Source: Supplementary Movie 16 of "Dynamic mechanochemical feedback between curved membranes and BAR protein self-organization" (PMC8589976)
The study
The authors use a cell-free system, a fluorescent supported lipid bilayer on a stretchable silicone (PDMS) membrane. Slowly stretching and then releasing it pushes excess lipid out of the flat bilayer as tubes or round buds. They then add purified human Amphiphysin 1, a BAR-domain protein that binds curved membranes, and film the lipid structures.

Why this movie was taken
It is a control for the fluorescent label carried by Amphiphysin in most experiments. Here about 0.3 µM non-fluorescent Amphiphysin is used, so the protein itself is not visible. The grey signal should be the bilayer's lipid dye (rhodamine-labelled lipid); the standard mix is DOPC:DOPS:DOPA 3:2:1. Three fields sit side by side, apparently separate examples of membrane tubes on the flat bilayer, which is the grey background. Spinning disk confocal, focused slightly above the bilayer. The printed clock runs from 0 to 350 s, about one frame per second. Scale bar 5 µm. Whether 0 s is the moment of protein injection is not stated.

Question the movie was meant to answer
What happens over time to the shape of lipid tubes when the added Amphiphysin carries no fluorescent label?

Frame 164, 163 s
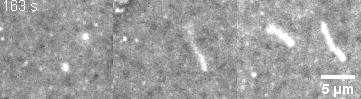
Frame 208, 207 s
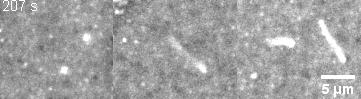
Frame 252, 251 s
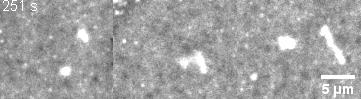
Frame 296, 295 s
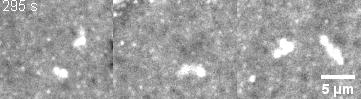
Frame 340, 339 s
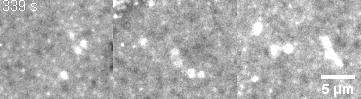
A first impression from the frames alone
Long silent period, then near-synchronous loss of the cylindrical shape. Seen: tubes stay smooth and bendable for about 210 s after the probable injection at 17-22 s. They then become lobed or beaded in order: upper third-field at about 229 s, middle at 234 s, first field at about 243 s, lower third-field at 244-259 s. Tubes of different length and orientation convert within about 30 s of each other. Inference: this suggests a shared threshold, such as protein density, membrane tension or late arrival of protein, rather than independent random nucleation on each tube. Unlabelled protein cannot separate these options. The fields appear to come from one acquisition, because focus and flow jumps coincide.

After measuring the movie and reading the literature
Neighbouring lipid tubes turn lumpy together
In one recording with an unlabelled curvature-binding protein, all five lipid tubes stay roughly smooth for over 200 movie frames and then become lobed or beaded within about 30 frames of each other, as the paper's picture of slow shared protein delivery and a common threshold would predict.

What cannot be tested comes first. Amphiphysin is invisible in this movie, injection is not marked, and neither coverage nor tension was measured. The supplementary figures showing this experiment's timing were not available. The cause is therefore inferred.

What is seen: five of five tubes, all in one acquisition and in crops chosen by the authors, change from smooth to lobed, beaded or kinked within about frames 230-262. A step fit over frames 25-340 places the width change at 221-246 for all five; two static spots step at 168 and 307. Near-coincidence is therefore supported, but the first reader's order of conversion is not.

What speaks against the observation: the preceding period is not demonstrably silent. Apparent width creeps up from frames 153-194 and one tube shortens early. However, saturation grows, and when contrast drops at the end, tube width returns close to its early value, so the creep may be optical. Lobe counts rise gradually rather than in a clear step. A background step at 239-240 lies inside the window, although beads are visible at 235-236, before it.

The seconds are unreliable. Movie 11 has the same dose, the same 351 frames and the same brightness changes at zero lag (r about 0.98; unrelated movie 0.21), yet its clock is three times slower. The delay is about 210 or 630 s. Matching of drift and texture did not confirm the shared acquisition.

Other movies support the claim only in part. In Movie 14, seven of nine sampled tubes convert over about 40 s, while one stays smooth longer; in Movie 15, five datable tubes of nine objects convert over 40-50 s. That spread is comparable with the delay there, so tight synchrony is shown only for Movie 16. In both, protein signal appears before conversion. The single no-protein control shows rounding, not beading.

The paper already supplies the most likely mechanism, which I put at 70%: slow delivery by bulk diffusion, with pearling at a comparable coverage whatever the dose (Fig. 3d). The bud in Movie 11 reshapes after the tubes, in line with its higher critical coverage. Late arrival alone, a patch-wide tension change and narrow multistep waiting times remain possible.

The nearest opened paper is the source itself. What is left is a small number, the spread between five tubes, and a practical warning: the printed clocks of Movies 11 and 16 conflict.

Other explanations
1. Late arrival only, tubes bare until about frame 220: about 11%. For: no protein signal here, long delay; the slow prior widening cannot count against it because saturation explains it at least partly. Against: labelled movies show protein on tubes before conversion, in Movie 14 about 40 frames before.
2. Patch-wide tension or osmotic change: about 8%. The injected buffer was matched; tension and evaporation were not measured. Not excluded.
3. Independent multistep processes per tube that happen to have narrow waiting times: about 5%. Simple one-step nucleation is unlikely; multistep is not tested.
4. Focus, saturation or display reveals earlier lobes: about 4%. For: clipping and the step at 239-240. Against: two static spots do not step at 220-245; beads at 235.
5. Tube-to-bud relaxation without protein: about 2% for the lobes. Movie 3 shows rounding without beads (Fig. 1d). It may cause part of the early shortening.

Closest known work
PMC8589976 (source, opened): same tubes, pearling, diffusion-limited delay and common threshold. Left over: the within-patch spread of onset (5 of 5 tubes within about 25-30 frames), a consequence of its model not stated in what was read.
PMC9091223 (opened for passages): endophilin N-BAR binding explained by bulk diffusion; same transport control, but vesicle suspensions, no tubes, no pearling.
PMC4614383 (abstract only): cooperative amphiphysin/BIN1 assembly by cryo-EM; no timing between tubes.
Five searches gave no report of synchronous pearling of separate tubes under a BAR protein; they covered only titles and abstracts of open papers.

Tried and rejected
Hinge fits for onset: capture slow widening confounded by saturation. Solidity, width variation and lobe counts: noisy, tilt-dominated, no sharp common step. Image drift between Movies 11 and 16: no correlation; no registration borders found in Movie 11; static texture match only 0.28-0.47. So 'same acquisition' rests on brightness and frame count. Shape decorrelation to decide 1 or 3 s per frame: inconclusive. Bud neck growth in Movie 11, my reading of a check, about 0.28 um per frame, gives about 280 or 93 nm/s; the paper's 20-75 nm/s at 0.25-0.35 uM mildly favours 3 s, but neither fits. Counting elongated objects: 7-8 to about 1 over frames 60-120 in Movie 15, but in Movie 14 a gradual fall starting before protein, against a sharp population step there.

